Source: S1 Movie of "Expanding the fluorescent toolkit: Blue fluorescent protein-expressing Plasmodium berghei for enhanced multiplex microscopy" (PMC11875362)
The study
The authors made two lines of the rodent malaria parasite Plasmodium berghei that express a cytosolic blue fluorescent protein (mTagBFP2 or eBFP2) from the Hsp70 promoter, and compared them with an existing mCherry line across the life cycle.

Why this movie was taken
It is part of the check on sporozoites, the stage that a mosquito injects into the skin. It shows the PbmTagBFP2 line. Sporozoites were dissected from salivary glands of infected Anopheles stephensi mosquitoes 18 days after feeding, activated in medium with 10% serum, spun onto the bottom of a glass-bottom well, incubated for 10 min at 37°C and filmed live by widefield fluorescence microscopy. There is a single panel in greyscale; the bright signal should be mTagBFP2 filling the parasite cytosol. No host cells are mentioned in this assay. The frame interval, total duration and scale are not stated, and no clock or scale bar is seen in the frames supplied.

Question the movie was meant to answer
Do sporozoites of this line move on the glass, and if so, along what kind of path and how fast?

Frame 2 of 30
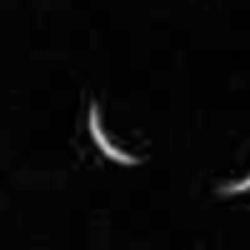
The Plasmodium sporozoite is a single, slender, polarised cell built to move through skin without cilia or changes in cell shape, and this one is already doing so. From other work, its curvature is maintained by a pellicle of inner membrane complex and subpellicular microtubules running back from the apical end. Serum albumin triggers calcium release and exocytosis of micronemes, which bring receptors to the surface (PMC4943629); TRAP-family adhesins are among them. Myosin A, anchored in the inner membrane complex, drives actin filaments rearward beneath the plasma membrane; these filaments average about 200 nm and reach nearly 1 µm in cryo-tomograms, longer than once thought (PMC12019134). Adhesins coupled to that flow grip the substrate, so the cell slides forward. On glass a curved body gliding this way mostly traces circles at 1–2 µm/s (PMC12884444). The assay asks whether parasites filled with mTagBFP2 still do this.

One complete sporozoite lies as a smooth crescent and has slid lengthwise by about a ninth of a turn (some 40°) since the first frame, clockwise in the image. A second, only partly in view, is also moving, its tail following its body out of the field. mTagBFP2 is continuous along the whole body and fades toward the tapered ends, consistent with an intact cell retaining its cytosol.

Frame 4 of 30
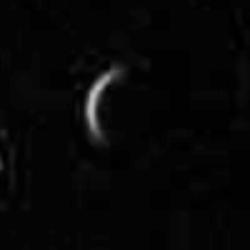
The sporozoite is gliding: it slides lengthwise along the arc set by its own curvature, clockwise as seen in the image, turning by a little over 50° and advancing about half a body length over two frames. The front end reaches onto new glass while the rear vacates the glass behind it, and the crescent turns with little change in length or bend. This fits front-to-rear force transmission by the actin–myosin motor, with new adhesions forming ahead and old ones releasing behind. Pivoting around one attached end or drifting in the medium would not readily make both ends follow the same curve. Sporozoites are known to glide apical end first, so the leading end is probably apical.

The front gains little in the first step and more in the second, while the rear gains slightly less in the second. That could reflect uneven adhesion turnover, though blurred tips make it uncertain. The neighbouring parasite slides out of view along its own, gentler arc, and does so in the opposite sense, counterclockwise in the image: its concave side faces away from the side the tracked cell would need for that direction of travel. Only its tail is seen, so this is suggestive rather than firm. Without a frame interval or scale, speed cannot be measured, and a full circle is not yet shown.

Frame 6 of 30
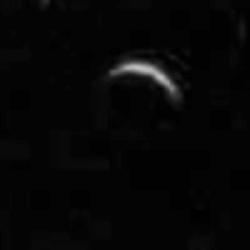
The sporozoite keeps gliding clockwise and now covers ground faster, moving about four-fifths of its body length over two frames, compared with about half before. Its front passes over the top of the arc and starts down the far side, while its rear draws up to about where its front was in the previous frame. Both ends and the middle stay close to one circle, so the cell's fixed curvature is still setting its path.

The front advances by similar amounts in both steps, without the earlier lag. Probably adhesions are now releasing about as fast as they form, so the motor's pull becomes smooth travel, though an uneven frame interval could also change the apparent pace. The leading tip is blurred while the rear is crisp; the front may be slightly lifted as it seeks new contact, or smeared by motion.

At this pace a full lap would take roughly seven frames. A bright tip, probably another sporozoite, has entered at the field's edge.

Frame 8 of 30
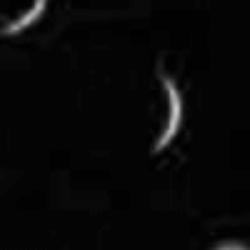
The sporozoite keeps gliding clockwise, now down the far side of its circle, but eases off: it turns by about 41° and then 34°, with front and rear slowing together. Motor pull or adhesion release along the whole body probably changed slightly, since neither end is held while the other moves on; in other work, sporozoites must rupture bonds at the rear to move forward, and stronger adhesion goes with slower gliding (PMC12884444). A faint extension behind the rear in the current frame leaves the circle, so it may be a lifted tip or image residue.

The parasite covers roughly two-thirds to three-quarters of its body length, less than in the previous interval, so I would revise the lap estimate to nine or ten frames.

A second sporozoite sweeps in front-first along its own arc, also clockwise. In other work, sporozoites have a strongly preferred turning direction, attributed to their asymmetric cell architecture. Two cells fit this, but the neighbour that left at the start seemed to turn the other way, and image orientation could reverse the apparent direction. A third cell's curved body is appearing at the opposite edge, its direction still unclear.

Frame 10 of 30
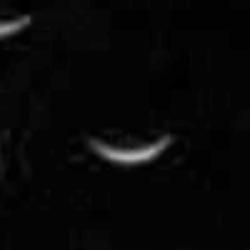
The sporozoite sweeps through a little under a quarter-turn as its motor keeps pushing it along its own curvature. It crosses the bottom of the circle, moving about four-fifths of its body length. The first step is shorter and the second longer, about 34° and then 46°, with both ends and the middle speeding up together. This suggests the whole cell was briefly held back, then slid freely. In other work, stick-slip gliding comes from adhesion turnover along the body, but an uneven frame interval could look the same.

The crescent keeps its bend and stays near the same circle, and its travel since the second frame adds up to roughly five-sixths of a lap. The faint extension behind the rear is gone and the tail now ends cleanly, so image residue is the likelier explanation.

The second sporozoite continues clockwise, its trailing end now in view as the front leaves the field. The third slides out of view, apparently also clockwise. Three of the four cells seen so far therefore turn the same way; the neighbour that left at the start is the apparent exception.

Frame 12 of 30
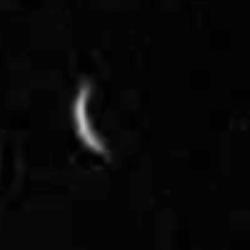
The sporozoite closes its first full lap since frame 2 here, so its motor and adhesions have kept working together through every phase of the circle. It moves up the near side, turning by about 80° over the two frames; added to the earlier intervals, that makes a complete turn in about nine and a half frames. Both ends still fit the circle it followed at the bottom. The circle as a whole has shifted a little since the start, by roughly a tenth of its diameter, as expected if a stiff pellicle holds the curvature while adhesions turn over beneath it and each new contact sets the course slightly afresh.

The two steps are nearly equal, about 37° and 41°. In the first, the rear gains more than the front, perhaps because the front was briefly held, though its blurred tip makes this uncertain.

The lap measures roughly three to four body lengths. If the cell is about 10–12 µm long and glides at the typical 1–2 µm/s, a lap would take some 15–45 s, but this movie cannot confirm that.

The second sporozoite has glided out of view.

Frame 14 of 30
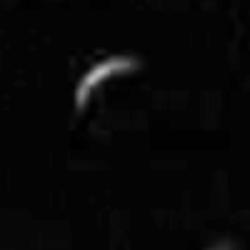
The sporozoite starts its second lap without pausing, so its motor keeps driving it forward on adhesions that are continually renewed. It glides up the near side and onto the top of the circle, turning by about 32° and then 37°, slightly slower than in the previous interval. The rear follows into the arc the middle of the body has just left, so the cell is still tracking its own curvature.

Front and rear both gain a little more in the second step, so the whole cell picks up pace together. The front half is now broad and dim while the middle stays brighter and narrower. Movement along the path should smear the tip lengthwise rather than widen it, so the front may have lifted slightly out of focus, although compression may exaggerate this. The tip also blurred near the top on the first lap. In other work, gliding sporozoites can detach one end while the rest of the body holds on.

A blurred signal, probably another sporozoite, appears at the field's edge. It lies where the third cell's arc appeared about seven frames ago, so it may be that cell returning after a shorter lap than the tracked parasite's.

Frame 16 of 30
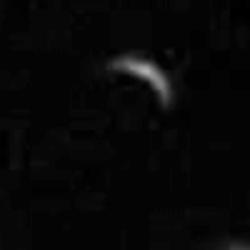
The sporozoite glides over the top of its circle and slows as it goes, turning by about 41° and then only 29°, roughly a fifth of a turn in total. Front and rear lose pace together, so adhesions along the body probably released more slowly in the second step, although an uneven frame interval could look the same. The path is unchanged, so a slower step does not disturb the curvature that sets the course.

The front is narrow and better defined again, while the rear half is now dim where the front was dim two frames ago. Either the rear has lifted slightly in turn, or focus or compression softens the thin ends there; this weakens my earlier reading that the front had lifted.

The signal at the field's edge shifts along the border, as the top of another clockwise arc would. Its course and timing match the third cell's passage seven frames earlier, so it is probably that sporozoite on its next lap, though too little is visible to be sure.

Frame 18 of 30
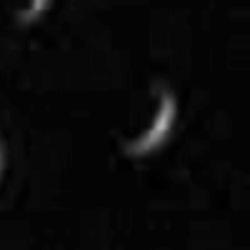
The sporozoite rounds the far side of its circle and reaches the bottom, about a quarter-turn, so its motor is carrying it through a second lap at a pace close to the first. It speeds up on the way, turning by about 38° and then 50°, with front and rear gaining together. Probably several adhesions released close together and the whole cell slid more freely, though uneven frame timing could add to this. Both ends stay on roughly the same circle, as expected if the pellicle holds the bend while adhesions are renewed beneath it. Both tips are dim beside a bright middle, so loss of focus at the tapered ends explains this as well as lifting does.

A neighbouring sporozoite enters front-first on a clockwise arc, about eleven frames after the second cell swept in. It may be that cell returning with a somewhat longer lap, though it was untracked outside the field. At another edge a curved body slides along the border like the near side of a clockwise arc; a faint signal passed there about seven frames ago, so this too may be a returning cell. The third cell's signal, at a different edge, has gone.

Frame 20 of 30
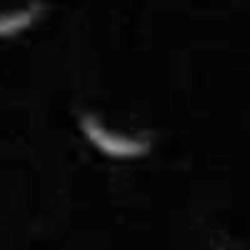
The sporozoite glides on across the bottom of its circle and starts up the near side, turning by somewhat less than a quarter-circle, so its motor and adhesions are still delivering steady thrust late in the second lap. The two steps are nearly equal, about 39° and 43°, and all parts of the body follow the same arc. The crescent looks broader and dimmer, but its total mTagBFP2 signal is unchanged, so the cell is slipping out of focus rather than leaking cytosol or bleaching. The soft tips also make it look shorter, which is more likely lost signal at the ends than contraction, because the bend is kept and the pellicle should resist shortening.

The neighbouring sporozoite glides on clockwise across its corner, closely repeating the second cell's passage eleven frames ago. This strengthens the idea that it is the same cell returning, with a slightly longer lap than the tracked one. The body at the other edge has slid on along the border and out of view, much as a faint signal did there about seven frames ago. If these are returning cells, lap times differ between sporozoites, so each has its own ratio of gliding speed to circle size.

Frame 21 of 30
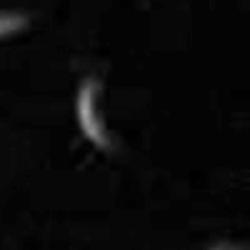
The sporozoite surges along its circle, turning by nearly 55° and covering about half a body length in this single frame step, against an average of about 39° so far. The move carries it past two full laps since frame 2, the second taking about nine frames like the first. The crescent climbs from the bottom of the circle onto the near side; front, middle and rear advance by similar amounts and the bend is kept, so the cell slides as one unit along its path. Probably several adhesions let go close together and the motor met little resistance for a moment. Comparable steps of about 50° came early in the first lap and three frames ago, so such slips recur.

The neighbouring sporozoite's rear follows its own clockwise arc but moves much less over the same step. An uneven frame interval would affect both cells, so this favours each parasite having its own stick-slip rhythm, although only the neighbour's tail is visible and its edges are soft. A blurred signal appears again at the third cell's edge, seven frames after it last appeared there, so that sporozoite is probably still circling.

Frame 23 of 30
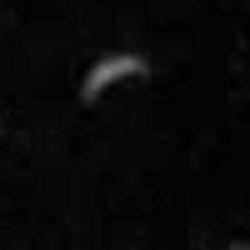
The sporozoite settles from its surge into two steps of about 41° and 34°, close to its long-run average, as it glides over the top of its circle early in the third lap. This suggests that the fast step was a brief release of resistance rather than a lasting rise in motor output. It covers about three-quarters of its body length, and both ends advance by similar amounts, so nothing here points to one end being held.

The body now looks broader and dimmer: it is almost twice as wide as at the start and its peak brightness is down by a third, yet its total mTagBFP2 signal has fallen by only about 5%. The parasite has therefore kept its fluorescent cytosol, with little bleaching, while the image drifts out of focus. The blurring has been growing since the middle of the second lap all round the circle, so it does not mark uneven glass or a lifted part of the cell at this point.

The neighbouring sporozoite's tail glides out of view. The signal at the third cell's edge shifts along the border, again as the top of a clockwise arc would.

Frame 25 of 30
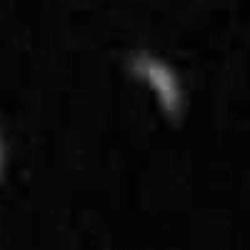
The sporozoite glides off the top of its circle and down the far side, so the motor and adhesions still deliver nearly steady thrust in the third lap. The crescent turns about 39° and then 41°, and the middle of the body travels smoothly along the expected arc. That fits the nine-to-ten-frame lap and shows no repeat of the earlier surge.

Front and rear advance by similar amounts and the cell does not lengthen, so neither stretching nor a rear grip is visible. It may look straighter in the current frame because focus is still softening and compression distorts the thin ends; the stiff pellicle has probably kept its bend throughout.

A body slides along the border at another edge like the near side of a clockwise arc. One crossed the same place about seven frames ago, and a fainter signal seven frames before that, so it is probably one sporozoite circling with a shorter lap than the tracked cell. Too little of it is visible to be sure.

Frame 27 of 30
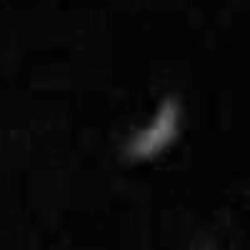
The sporozoite glides down the far side of its circle and onto the bottom, well into its third lap, with motor thrust and adhesion turnover still working together. It turns by about 39° and then 38°, close to its usual rate, so the nine-to-ten-frame lap holds.

The body keeps nearly the same length, so nothing here requires a stretched cell to recoil. The front seems to gain slightly more than the rear in the second step, but both tips are soft, so this is at most weak evidence for uneven adhesion turnover. Such even steps suggest that adhesions are forming and releasing about as fast as the motor pulls.

The body at the neighbouring edge slips out of view, and a very faint signal appears near the bottom of the field. It lies near where the third cell has appeared every seven frames and comes at about the right time, so that cell is the likelier candidate than the second one, which entered at a different edge.

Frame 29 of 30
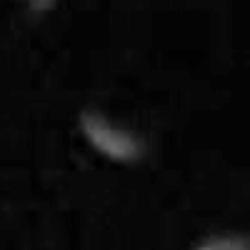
The sporozoite carries its third lap across the bottom of the circle and starts up the near side, turning by roughly a quarter-circle, so motor and adhesions show no sustained loss of output. It turned through about the same sector on each of the two earlier laps, which supports a steady lap time and a nearly stationary circle. The two steps are about 44° and 39°. The front gains more at first and the rear more afterwards, as would happen if rear adhesions let go slightly later, but the ends are blurred and the rear tip is blocky in between, so this remains a guess.

The body at the lower edge is now clearly a bright cell, seven frames after its last passage, the third such return. At the opposite corner the second sporozoite's signal comes back about eleven frames after its last entry, as it did once before. They are probably the same two neighbours still circling, one with a shorter and one with a longer lap than the tracked cell, though their paths outside the field are unseen. So this mTagBFP2 line supports sustained circular gliding, with each parasite keeping its own pace, but its speed in µm/s remains unknown.

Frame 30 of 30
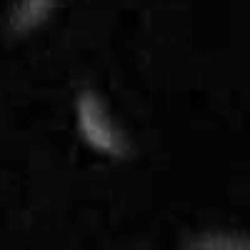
The sporozoite keeps gliding into the near side of its circle, but this step is slower. It turns by about 27° and covers a little over a quarter of a body length, after steps of 44° and 39°. Adhesions probably resist release briefly while the motor keeps pulling, the slow half of a stick-slip rhythm. Steps nearly as short, of 24–29°, came early in the first and second laps and were followed by faster ones, so one short step does not show that the cell is tiring. The front gains new glass while the rear seems to lag slightly. The rear is now faint and cut by compression, so a rear grip cannot be confirmed.

The neighbour at the opposite edge extends further into the field along a clockwise arc, so the slowing is not obviously shared. The other neighbour remains at its border, dimmer and too incomplete to judge.

The sporozoite has now completed three laps since frame 2 on a nearly fixed circle, at nine to ten frames each. It is blurred to about twice its first width, yet its total mTagBFP2 signal is within about 5% of the start, so it ends out of focus rather than damaged. mTagBFP2 expression is therefore compatible with sustained circular gliding, but without a time or length scale, neither normal speed nor any slight impairment can be judged.

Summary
A Plasmodium sporozoite glides without changing shape. From other work, surface adhesins grip the substrate while a myosin anchored in the inner membrane complex drives actin and the attached adhesins rearward, and a microtubule-braced pellicle keeps the body curved.

The tracked sporozoite fits that machinery. It was already gliding between frames 1 and 2. Counted from frame 2, it closed its first lap between frames 11 and 12, its second by frame 21 and its third at about frame 30, so a lap takes a little over nine frames. It kept its curvature, stayed close to one circle whose centre shifted by only about a tenth of the diameter, and was never seen to stop. Individual steps varied around a mean of 39°, from about 24° (frame 3) and 27° (frame 30) to more than 50° (frames 5 and 21), probably reflecting uneven adhesion release. Three neighbours passed the field edges repeatedly on clockwise arcs; another, leaving in frames 1–3, appeared to turn the other way. Real times are unknown because no frame interval is given.

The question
Partly answered. Sporozoites of this line do move on glass, and the path is clear: one cell glides lengthwise around a nearly fixed circle, clockwise in the image. Frames 2–12 show the first lap, and frames 12–30 show the path repeated. Each lap takes nine to ten frames and covers three to four body lengths, so the mean speed is roughly two-fifths of a body length per frame. Speed in µm/s cannot be obtained without a frame interval and scale. The companion movies show one mCherry and one eBFP2 sporozoite also circling clockwise, at about 24° and 44° per frame. The mTagBFP2 cell lies between them, but unless all were filmed at the same interval these rates cannot be compared as speeds. One fully tracked cell per line also cannot give the motile fraction.

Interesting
1. Turning direction, with a possible exception. The tracked cell, three neighbours and the cells in both companion movies turn clockwise in the image. In other work most sporozoites circle counterclockwise, and clockwise gliding becomes more frequent when microtubules are fewer (PMC6669926), so these images are probably mirrored rather than the line abnormal. The neighbour leaving in frames 1–3 slides along an oppositely turning arc. Confidence is fairly high for the shared direction and low to moderate for the exception, since only its tail is seen. Score many cells in wide fields with known image orientation.

2. Each cell with its own pace. Signals recur at two edges every seven frames and at a third about every eleven, against nine to ten for the tracked cell. If these are returning cells, speed or circle size differs between parasites. The tracked cell's fast and slow steps could mean stick-slip adhesion turnover; the mCherry and eBFP2 cells also step unevenly, so this is not peculiar to mTagBFP2. Confidence is moderate for differing laps and low to moderate for stick-slip, because frame timing is unknown. Film faster with timestamps in a wider field, add reflection interference contrast to see contacts, and apply low-dose actin drugs.

3. Dimming without stopping. From about frame 14 the parasite becomes broader and dimmer, ending with half its peak brightness and about twice its width, but its total signal falls by only about 5%. This is loss of focus, with little bleaching and no loss of cytosol; the eBFP2 cell blurs in the same way and the mCherry cell does not. Confidence is high. Whether focus drift or slow lifting of the cell moves it out of focus is open, though neighbours blur too, which favours drift. Hold focus automatically and include fixed parasites as a reference.

